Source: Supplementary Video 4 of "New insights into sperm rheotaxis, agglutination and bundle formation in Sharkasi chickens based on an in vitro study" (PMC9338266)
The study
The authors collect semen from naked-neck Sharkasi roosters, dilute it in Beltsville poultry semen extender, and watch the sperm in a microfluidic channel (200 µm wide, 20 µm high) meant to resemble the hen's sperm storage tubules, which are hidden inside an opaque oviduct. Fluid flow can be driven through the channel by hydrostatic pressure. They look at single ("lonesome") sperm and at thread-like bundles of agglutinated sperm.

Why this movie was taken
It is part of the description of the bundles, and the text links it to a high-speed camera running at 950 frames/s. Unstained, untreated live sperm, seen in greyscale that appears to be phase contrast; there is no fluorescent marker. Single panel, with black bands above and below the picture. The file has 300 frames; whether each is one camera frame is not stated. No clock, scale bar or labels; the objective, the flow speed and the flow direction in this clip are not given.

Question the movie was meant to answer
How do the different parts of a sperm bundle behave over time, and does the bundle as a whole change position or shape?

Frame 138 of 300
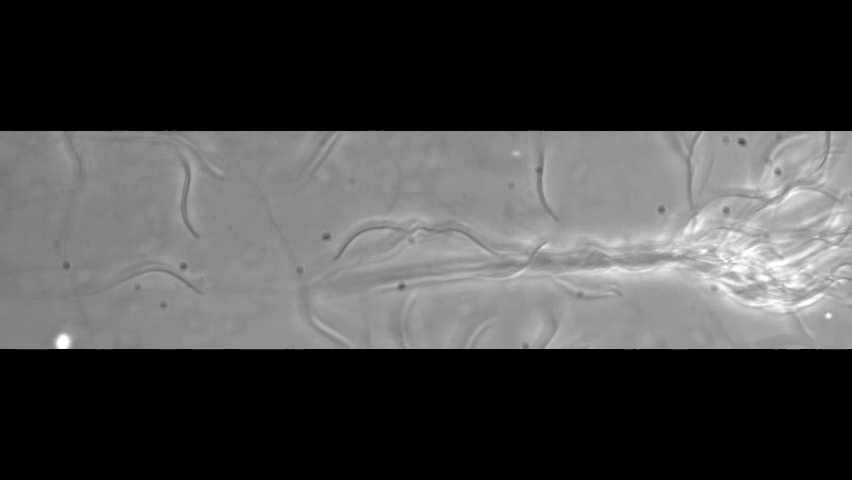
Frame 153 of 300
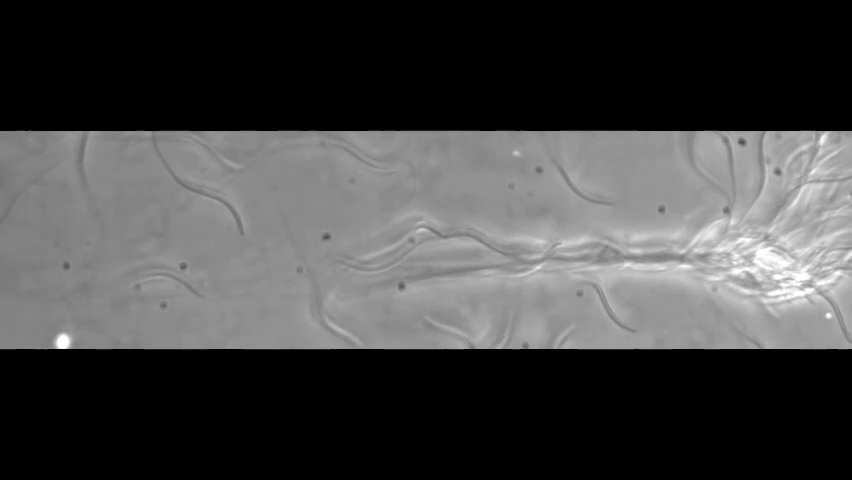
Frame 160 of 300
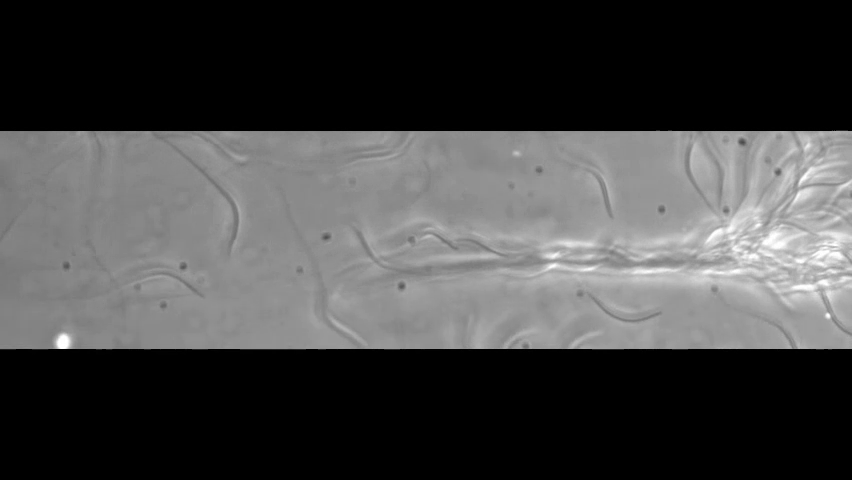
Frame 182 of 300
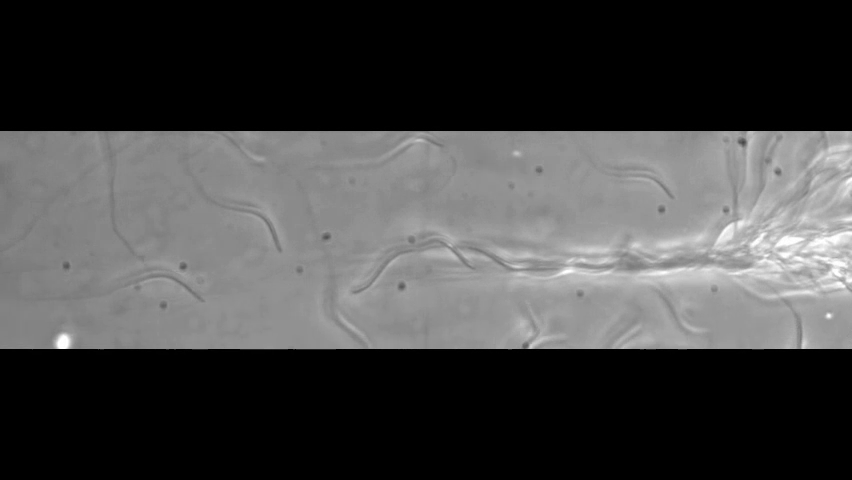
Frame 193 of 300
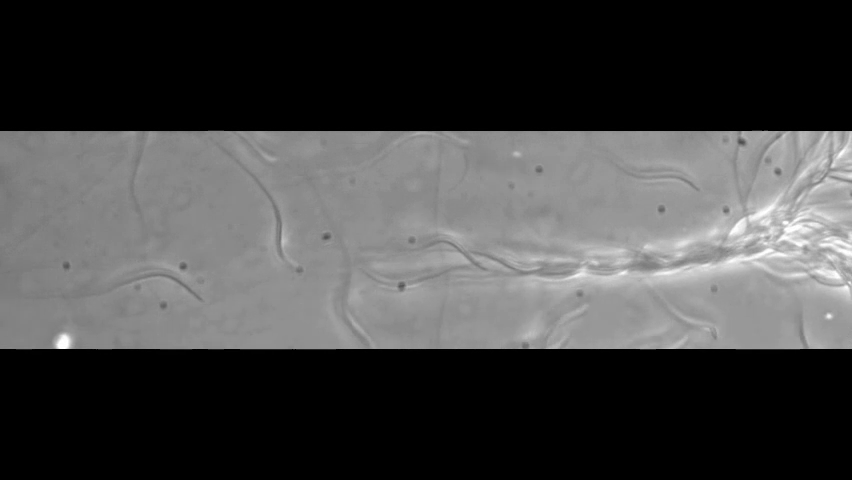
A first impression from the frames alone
The bundle may roll about its long axis: the straight filament brush and the wavy flank filament swap sides. Seen: up to about frame 138 the straight striated brush forms the lower branch of the rear fork, rising toward the heads, with the wavy flank filament above it and an open gap between. Over about frames 153-182 the gap closes and the trunk looks more braided. From about 197 to the end a similar straight brush lies above the wavy filament and slopes down toward the heads. Inference: the rear half may have rolled by roughly half a turn, or one branch may have slid over the other. The notes treat the trunk as bending in a plane. A roll would offer another reading of the apparent bends (a curved rod turning), the braiding and the timing of the flank detachment. Many sperm roll as they swim, so a collective roll is plausible, but it is not established here. The brush seen after 197 may not be the same filaments as before.

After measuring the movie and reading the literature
Sperm bundle's side strand slides, no proven roll
In one event in a swimming bundle of rooster sperm, a wavy side strand slides down across a straight bunch of filaments that fades almost in place, while another band shows up above it, so the apparent swapping of sides does not show that the same filaments rolled over.

First, the limits: this is one event in one bundle, and the tests that would settle a roll (depth, or labelled single filaments) cannot be run on this movie. Nor can a focus shift be excluded: the fixed dark spots have the same coordinates in Video 5, so they are probably dust in the optics.

The first reader saw a straight brush below a wavy flank filament early on and a similar brush above it later, and suggested a roll. Both end states are real. The question is whether the same filaments changed sides.

I followed the lines in six columns over frames 154-172. In six of six the flank moves down 13-20 pixels, while the lower brush rises no more than about 7 pixels before fading or meeting the flank. At x=480 the flank goes from 240 to 257 and the brush from 268 to 265, its prominence falling from 46 to 10-16 by frames 164-165. The change of sides is therefore mostly the flank strand sliding across the brush's line.

The upper band is not the whole brush relocated. In four of six columns the upper band, flank and brush are seen together; at x=500 and 510 this happens in frames 154-161, while the brush is still dark. The other two columns are confused by a second rod. Slope/position maps show no ridge crossing from the lower to the upper place, although they do follow the flank strand. This is close to what the first reader named as refuting.

Some measurements go the other way. At x=495 the upper band strengthens (4 to 19, frames 159-166) nearly as the brush vanishes (35 to 5 or less, frames 159-164), and no separate upper band is seen there earlier. The upper band later rises from about 244 to 235 while the flank goes down. The brush's contrast loss could be movement in depth. So part of the brush may have turned out of focus, and a partial roll is not excluded. Splaying tails and the uncovering of an upper trunk edge explain the same pixels more simply; the cause is untested.

Of five other movies opened, none shows a traceable exchange, but only Videos 2 and 5 are magnified enough, and in both the strands cannot be followed.

The paper already says that the heads drag the bundle 'in a spiral-like movement', citing this video, and its companion repeats the phrase. In the passages read, neither measures rotation. What is left is a caution: strand order in one plane is not evidence of roll. I give about 18-20% to a partial roll and about 5% to the half-turn swap.

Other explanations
1. Half-turn roll with the same whole brush ending on top, about 5%. For: end states look swapped. Against: the brush never travels (6 of 6 columns) and coexists with the upper band (4 of 6).
2. Partial roll or slow spiralling, with part of the brush passing out of focus or far-side filaments uncovered, about 20%. For: contrast loss, near-simultaneous upper gain, later counter-motion, and the paper's 'spiral-like' wording for this video. Against: no depth, no rotation sense, no full cycle, no filament tracked across. Not excluded.
3. Pure in-plane bending of the whole trunk, about 5%. For: the trunk tilts later. Against: flank and brush do not shift together (about 17 px against 3 px at x=480).
4. Focus or codec artefact alone, about 5%. For: compressed file; dust cannot report focus. Against: the flank stays dark while its neighbour fades, and its displacement is far above noise.

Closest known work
Nearest, opened: PMC9338266 (source), same movie, spiral-like bundle motion stated in words; what is left is only a frame-by-frame account of one strand crossing, which does not establish rotation. PMC9640612 (opened, passages): same group and strain, bundles 'swam parallel to each other in a spiral-like movement'; no roll measurement in the passages read. PMC4354980 (opened, passages): single mouse sperm roll in step with the beat or episodically; a head-attached trio was non-rolling; not bird bundles. PMC9591104 (opened, keyword search): bull sperm bundles, no passages on rolling or rotation found. PMC10729817 and PMC8387022 (search abstracts only): rolling of single human and bovine sperm.

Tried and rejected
Fixed-column and drift-following kymographs: show the flank descent, leave brush identity ambiguous. Slope/intercept (Radon) maps searched for a continuous lower-to-upper path: none found, though the maps do follow the flank. Dust contrast as focus gauge: dropped, same spots in Video 5. Sharpness comparison of flank, lower and upper bands: returned no output, not used. Codec-refresh check: no background jump flagged in frames 154-170, though kymographs look blocky. Late weak lines as proof of a remaining brush: downgraded, may be a trailing sperm. Columns 460 and 470 in the coexistence count: set aside, a second rod confuses them. Video 5 kymographs: too crowded. Literature searches: no paper found measuring roll of avian sperm bundles.

